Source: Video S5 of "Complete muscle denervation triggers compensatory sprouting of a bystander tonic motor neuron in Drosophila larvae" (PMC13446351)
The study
The authors genetically kill or silence identified motor neurons supplying the dorsal-longitudinal (DL) body-wall muscles 1, 2, 9 and 10, and examine how a spared neuron, MN1 (normal target: muscle 1), and the muscles behave.

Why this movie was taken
It belongs to a set comparing muscle activity between genotypes in intact third-instar larvae during forward crawling movements. Here (CQ ∪ Is-lexA > Aop-RPR) the cell-death gene reaper removes the other motor neurons of the DL muscles, tonic MN2, MN9 and MN10 and phasic MN-Is; MN1 is spared. Muscles express the calcium sensor GCaMP6f (44H10 enhancer), brighter when calcium rises. Display is false colour, apparently dark blue (low) through magenta to orange (high). Single panel. Cyan outlines in the opening frame mark DL muscles; the one labelled 2 is muscle 2. Larva under a coverslip on agarose, 5× objective. Frame interval and scale not given.

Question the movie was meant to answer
Do the outlined DL muscles show calcium changes or shortening during crawling movements, and how do they compare with surrounding muscles?

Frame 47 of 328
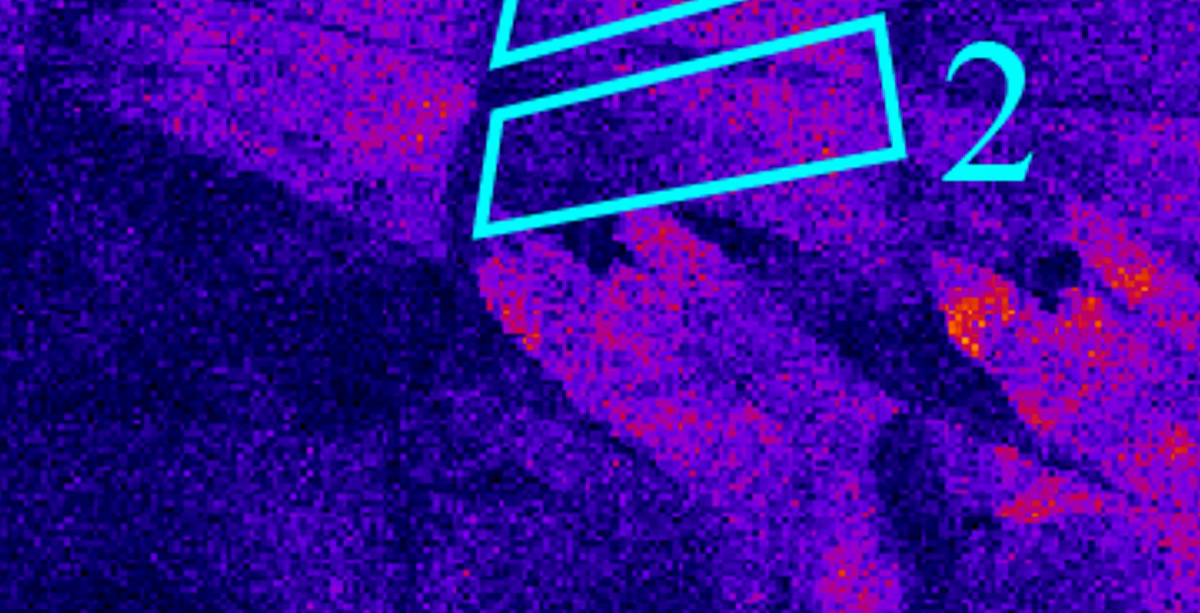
The body wall of this larva is a repeating set of muscles, each a single multinucleate fibre, that shorten segment by segment from tail to head during forward crawling. Normally a tonic type Ib motor neuron drives each dorsal-longitudinal fibre, while the phasic neuron MN-Is contacts many of them. Both release glutamate, which depolarises the fibre; calcium then enters through voltage-gated channels, the sarcoplasmic reticulum releases more, and the sarcomeres shorten. GCaMP6f reports that calcium rise.

The opening card gives the genotype, reaper under CQ and 27E09, and the authors' verdict, "All 4 Muscles Active". In other work CQ labels MN2, MN9 and MN10, and also MN3 and MN4 (PMC6994239), while 27E09 labels Is neurons (PMC7424871). Muscle 2 should therefore have lost both its usual inputs while MN1 survives. If it is active, another neuron must drive it, and MN1 growing onto it is the obvious candidate. The test is whether muscle 2 raises its own calcium or is merely carried along by innervated neighbours.

Muscle 2 is present as a fibre at low to moderate GCaMP6f signal, dimmer at one end than the other. The oblique fibres just beside it, and their counterparts in the next segment, are brighter, with the strongest patches near some fibre ends. Those neighbours may be active or partly contracted, but uneven sensor expression, fibre thickness or focus could give the same contrast. One frame cannot show whether muscle 2 is silent or active.

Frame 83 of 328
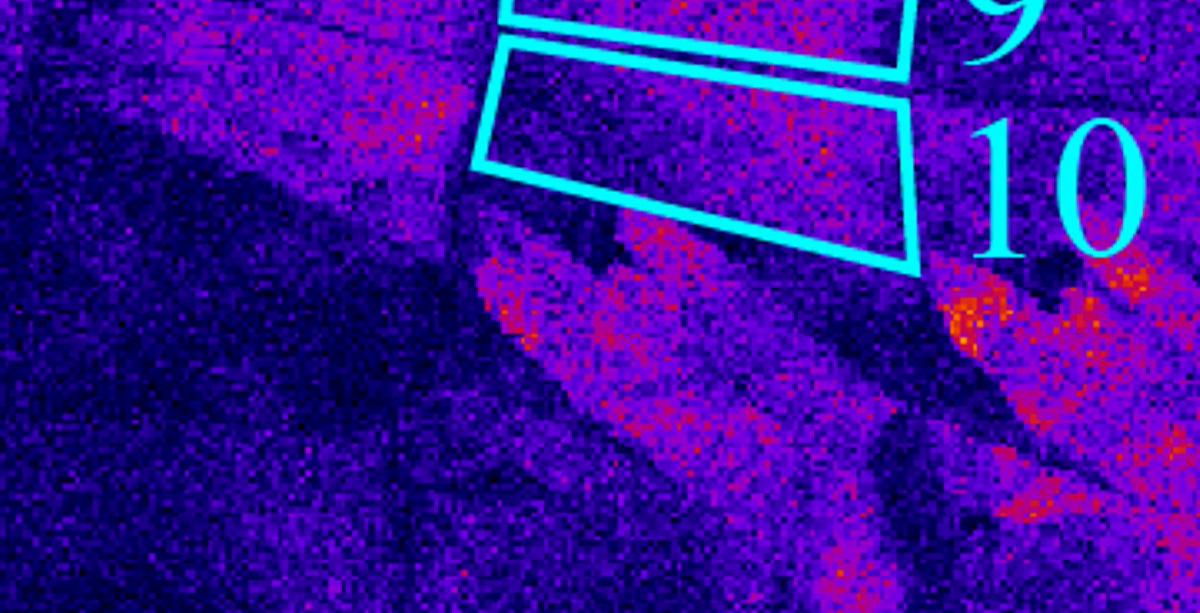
The larva shows no new muscle activity here because this is one held image with new outlines: the fibres and even the fine grain of the GCaMP6f signal repeat exactly. The stillness therefore says nothing about whether these muscles are silent.

The outlines do show the anatomy. The dorsal-longitudinal group is stacked in two layers: in other work, muscles 9 and 10 are external, next to the cuticle, and muscle 2 lies internal to them (PMC6391064). The outlines of 9 and 10 slope one way along the body and those of 1 and 2 the other, so they cross. Muscle 10 crosses the area marked earlier as muscle 2. My earlier reading of muscle 2 as dimmer at one end needs correcting, because that signal probably mixes both fibres. Muscle 9 lies just dorsal to 10, and only part of it, like muscle 1, is in the field.

Muscles 2, 9 and 10 should all have lost their own tonic neuron and MN-Is, so a calcium rise in the overlap of 2 and 10 would be hard to assign to one fibre without seeing which edges brighten or shorten.

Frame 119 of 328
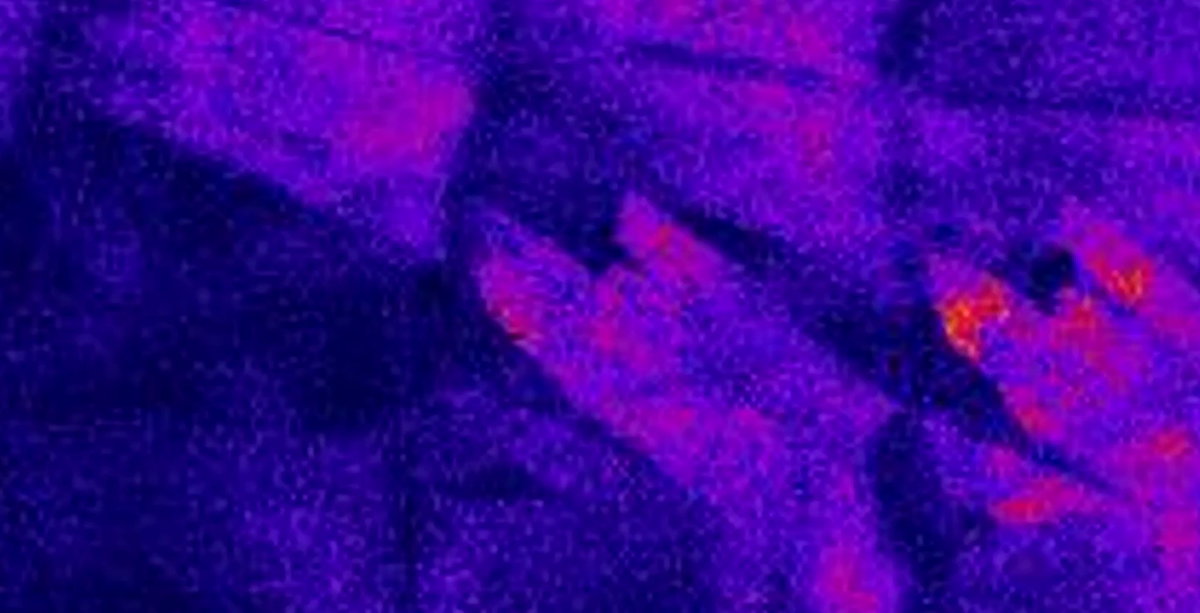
The body-wall muscles are still in the same state: no fibre has shortened, no segment border has moved, and no GCaMP6f rise stands out. The outlines have gone and the grain has softened, so playback is probably starting, but the softening is largely compression and should not be read as falling calcium. This gives the baseline before a contraction wave, not evidence that the dorsal-longitudinal muscles are silent.

With muscle 10 uncovered, its signal is dim near one segment border and stronger toward the other. The dorsal-longitudinal fibres in the adjoining segment show the same gradient, in the same direction. A pattern repeated from segment to segment probably reflects anatomy, such as fibre overlap, thickness or sensor distribution, more than local calcium entry. The bright ends of the neighbouring oblique fibres also persist. The useful comparison will be each fibre's change from this baseline, together with its length.

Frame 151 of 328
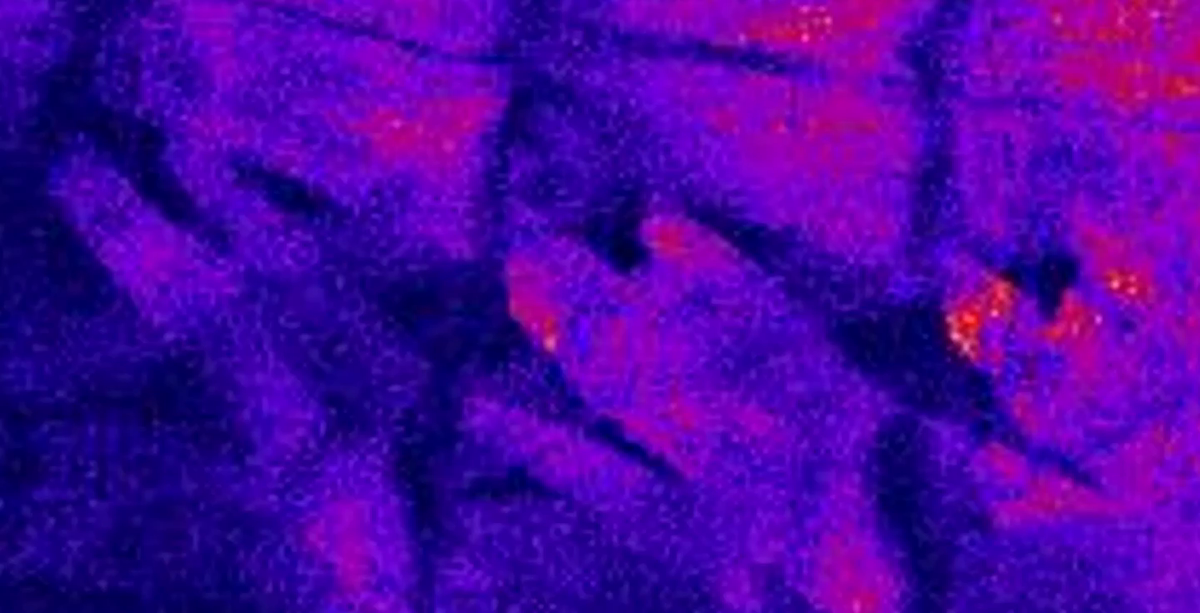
The dorsal muscles brighten in one quick step, between frames 128 and 134, before any segment shortens, and then hold most of that level. GCaMP6f rises first and most strongly in the dorsal fibres of one end segment, then in the adjoining segment. There the strip outlined as muscles 2 and 10 gains about a third. The oblique fibres just beside that strip stay level, so this is not a uniform gain in light. Calcium entering as a contraction wave approaches would fit, but the body wall tilting toward the coverslip or into focus could add to it.

In the opposite end segment, a long oblique fibre emerges from near background by frame 151, with crisp gaps beside it where there was only haze. Either calcium entry or tissue moving into focus could do this, probably both.

The borders of the adjoining segment shift together and their spacing does not fall, so the dorsal-longitudinal fibres have not contracted. Muscle 1 alone would not easily explain the strip, because its outline lies more dorsally. A calcium rise in muscle 2 or 10, driven through MN1, is possible, but the overlapping layers and the missing shortening leave it unproven.

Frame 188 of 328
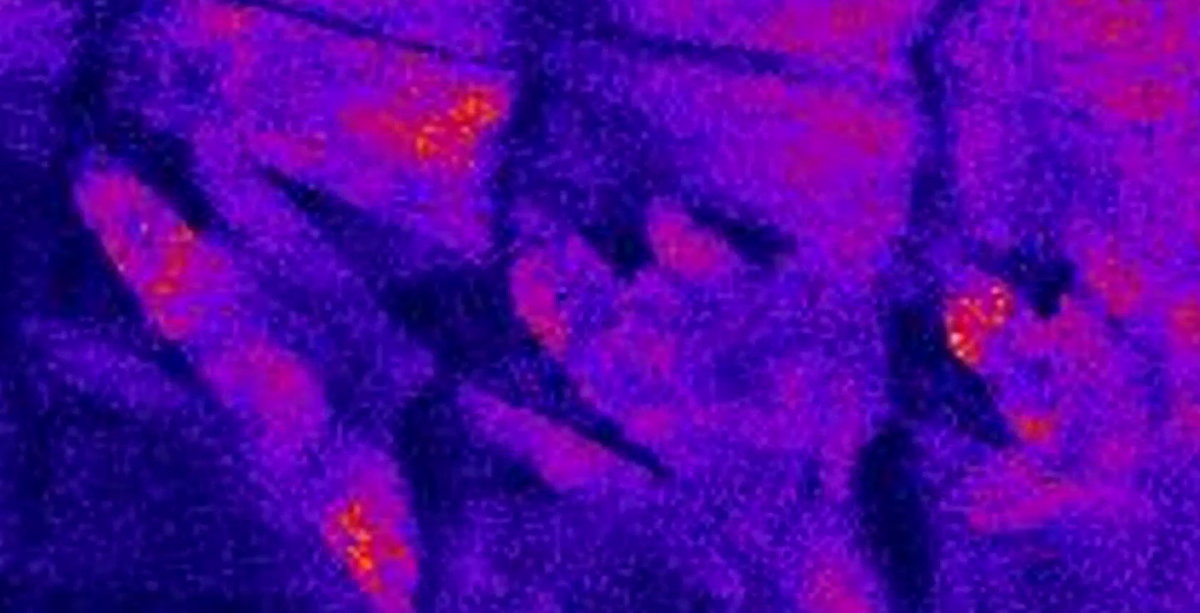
A long oblique fibre in the end segment that was dimmest earlier probably now takes in calcium. Its GCaMP6f signal holds nearly steady, then jumps along most of its length in a short step, between frames 162 and 171, and stays high. Synaptic drive would do this: depolarisation spreads through the fibre, and calcium enters and is released along it. The adjacent strip changes far less, though sharper edges and a faint new fibre nearby suggest that focus still contributes.

The same segment's dorsal-longitudinal strip brightens by about a fifth, mainly at its already stronger end. By comparison with the outlines in the middle segment, this place corresponds to muscles 2 and 10 more than to muscle 1, so MN1 acting on muscle 1 alone is a poor explanation; tilt or drive to a fibre that lost its own neuron remain possible.

In the opposite end segment, fibres low on the flank brighten briefly twice and fall back each time, either short calcium transients or flickers of focus. Its dorsal fibres dim slowly, and the middle segment's strip hardly changes, so no wave can be traced yet. The bright oblique fibre has not clearly shortened, and segment spacing changes only slightly, so any calcium rise is not yet matched by clear contraction.

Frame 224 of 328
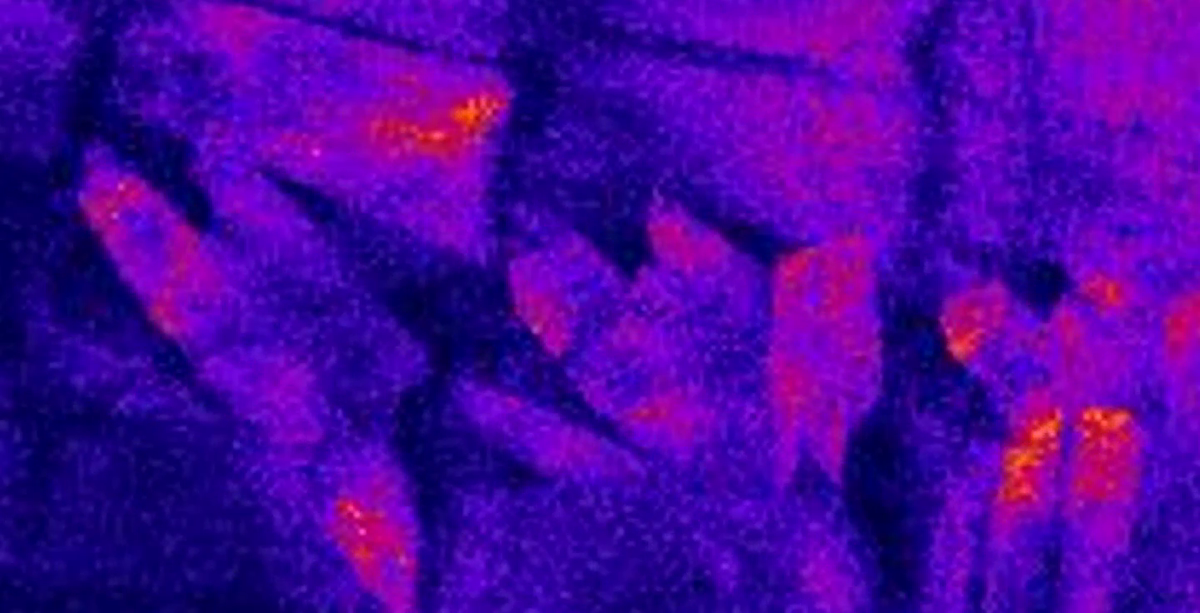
Transverse fibres, which run around the body instead of along it, now probably take in calcium in the middle segment and in the end segment that brightened first. In that end segment a parallel pair appears in one short step, between frames 192 and 197, and stays as the strongest signal. In the middle segment a broad, fork-ended fibre beside the segment border builds up more gradually over the same period. Their orientation fits the lateral transverse group, perhaps with a segment-border muscle. Motor neurons of another nerve drive these, so reaper should spare them; in other larvae lateral transverse muscles activate last in each segment, after the longitudinal ones (PMC6994239).

Both segments light up too closely together to show a travelling wave, and a shift in the focal layer could contribute, since a faint band running another way disappears there. The segment borders and neighbouring fibre ends barely move, however.

The dorsal-longitudinal strips neither join this step nor visibly shorten. The long oblique fibre dims somewhat along its middle, suggesting partial calcium recovery.

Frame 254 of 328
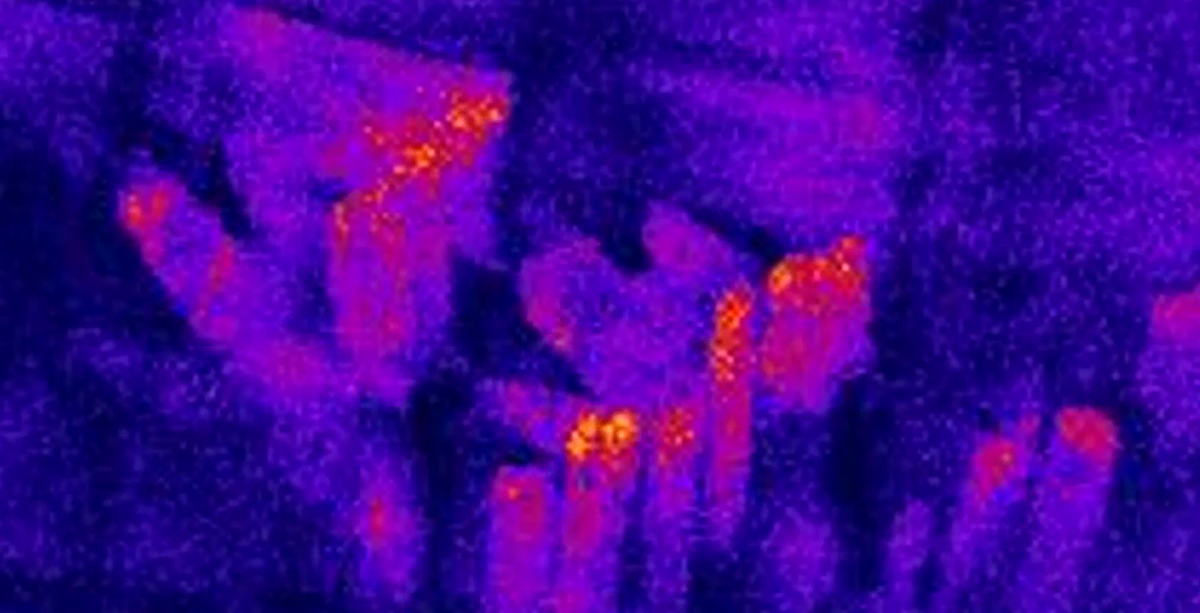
The calcium response has probably stepped one segment on. Four parallel fibres in the middle segment, matching the lateral transverse group, brighten together in one short step and stay bright, while a broad fork-ended transverse fibre appears beside the border of the next segment. This repeats, one segment over, the earlier pair of events, so my doubt about a travelling wave now looks too strong. Spared motor neurons recruited in sequence would explain it, though focus may help reveal these deep fibres.

The middle segment's broad fibre now shortens by about a third and brightens most near its dorsal end, linking the calcium signal to contraction. The newly recruited segment also begins to compress, mainly late, as its long oblique fibre's far end moves toward the border.

Its dorsal-longitudinal strip moves with it, but the growing bright edge meets the transverse fibre, so it cannot be assigned to muscle 2, 9 or 10. The middle strip does not brighten. The segment recruited earlier dims, through relaxation or defocus.

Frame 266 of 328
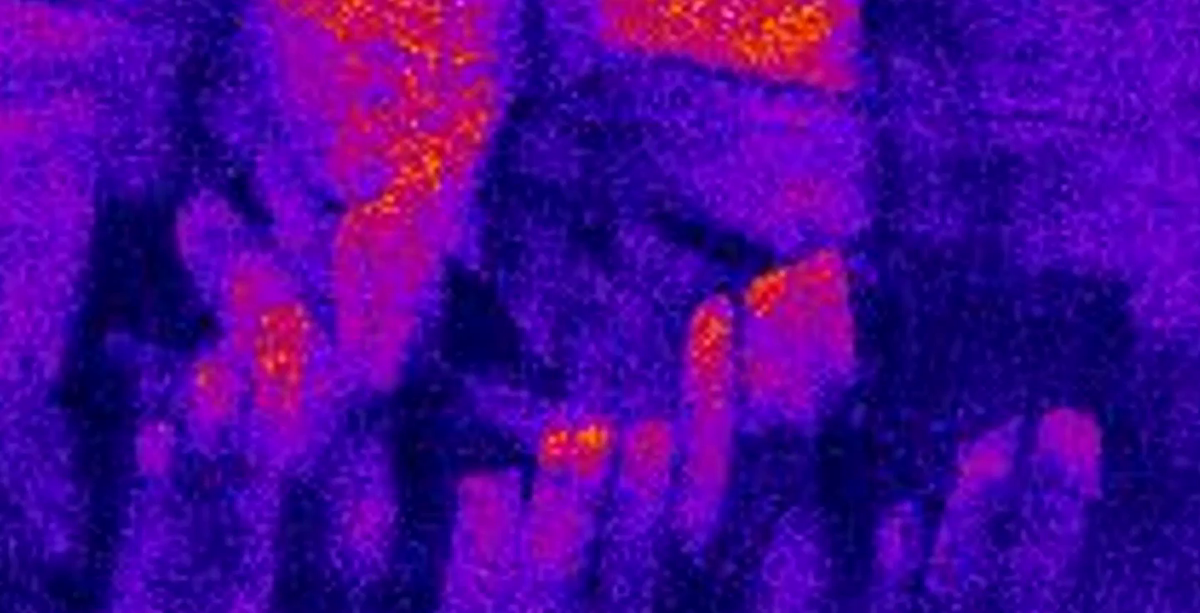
The contraction wave reaches the lateral muscles of the leading segment. Its transverse fibres, two of them clearly, emerge and brighten beside the long oblique fibre, whose far end is drawn toward the opposite border as the segment compresses. Behind it, the middle segment's oblique fibres fade and transverse fibres in both trailing segments dim, consistent with calcium being pumped back into stores, though defocus may add. This third step strengthens the case for sequential recruitment of spared motor neurons.

More dorsally, a longitudinal band lights up in the leading and middle segments together within a few frames, 254 to 261, and the middle one reaches about three times its earlier signal. Its sharp lower edge follows the boundary outlined between muscles 9 and 10, and its bright rear end lies outside the outline of muscle 1, so muscle 9 is the best candidate. Muscle 9 has lost its own neuron, so this activity would mean that another input, probably MN1, now reaches it. The middle band also becomes about a tenth shorter, together with its segment. Synchrony across segments is odd for a travelling wave, and body roll may help reveal the bands.

Just below the edge, the middle strip outlined as muscles 2 and 10 rises only by about 15% and stays dim, so its drive is weak at most. The leading strip brightens more, so the group does not respond evenly.

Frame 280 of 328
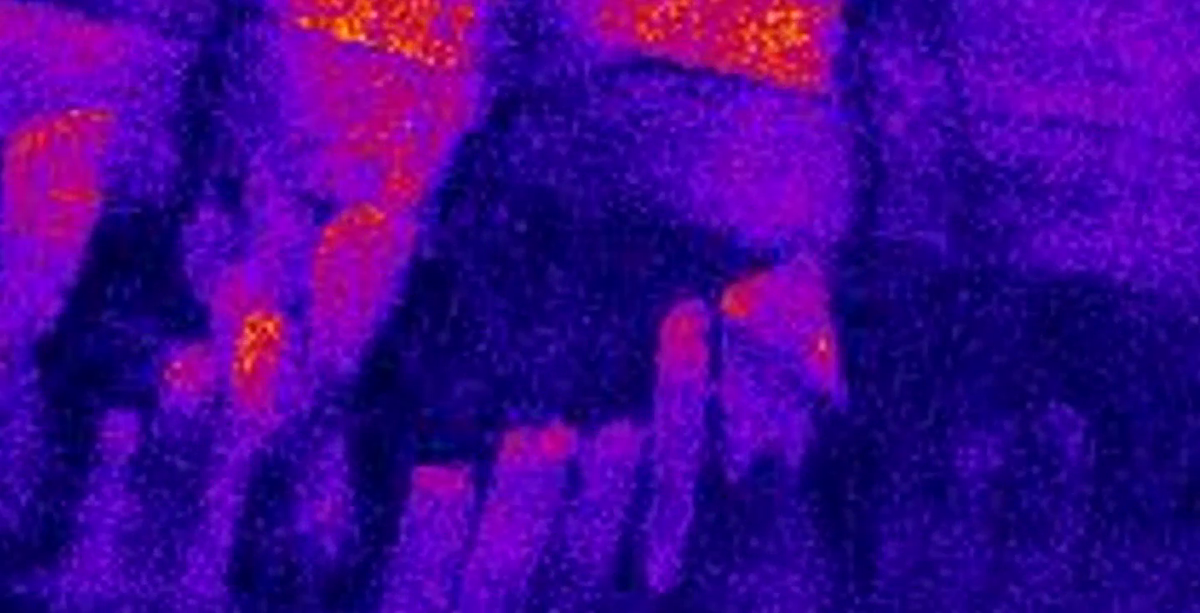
The contraction wave moves on again, with recovery behind it. In the segment ahead of the leading one, a broad fibre beside the border gains GCaMP6f signal gradually, in the same place as fibres recruited earlier in the segments behind it. That fits spared motor neurons firing in turn, although the compressing leading segment also pulls its forward border back toward the tail and brings that fibre further into view. In the rearmost segment, the transverse fibres fade almost to background. The middle segment's transverse fibres dim more slowly, keeping signal at their dorsal tips, and spread apart, but dorsally this segment stays about a tenth shorter than at the start, so it has not yet re-lengthened there.

The leading segment's dorsal band narrows further from both ends and is now nearly a quarter shorter than when it lit up. It stays bright, so here calcium and shortening coincide. Its paler strip shortens too, but could be pulled along. The middle segment's dorsal band also stays bright, which supports working input to the muscle 9 region. The strip beside it remains dim and largely moves with its segment. Weak drive to muscles 2 and 10 would look like this, and so would fibres that are only being carried; their overlap prevents a choice.

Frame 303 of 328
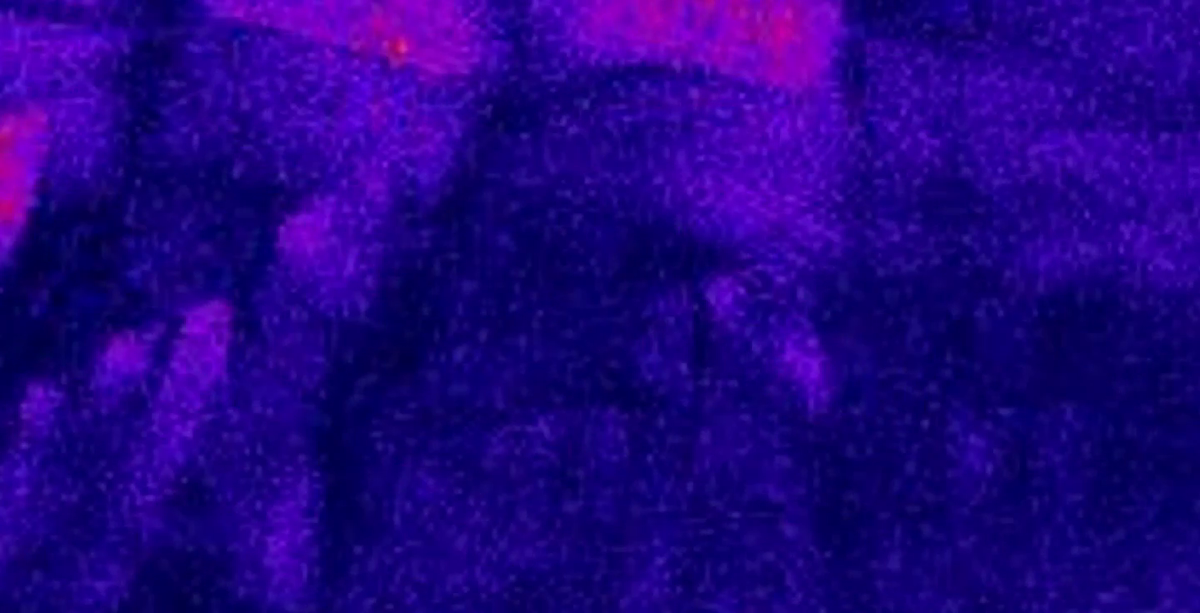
The muscles are now relaxing behind the contraction wave. Calcium is probably being pumped back into the stores (by SERCA), letting the crossbridges release. The leading segment's dorsal band keeps its signal at first, then dims and re-lengthens by about a fifth as the border ahead moves away, so its earlier narrowing was a reversible contraction. The segment's transverse fibres lose their bright, blunt ends and stretch out. The middle segment's transverse fibres hold some signal, then fade almost to background late. In the segment ahead, the broad fibre stays comparatively bright as the body carries it out of view, as expected if activity has passed forward.

The leading dorsal-longitudinal strip loses about half its signal, so its brightening was transient; calcium, stretch thinning the sensor, or both could explain this. The middle segment's dorsal band falls by about a third and the strip below it, where muscles 2 and 10 were outlined, by about a quarter at its brighter end. The strip's fall could be the end of a small calcium response. However, even the rear segment loses much of its dorsal signal, so focus or contact probably contributes to the general fall.

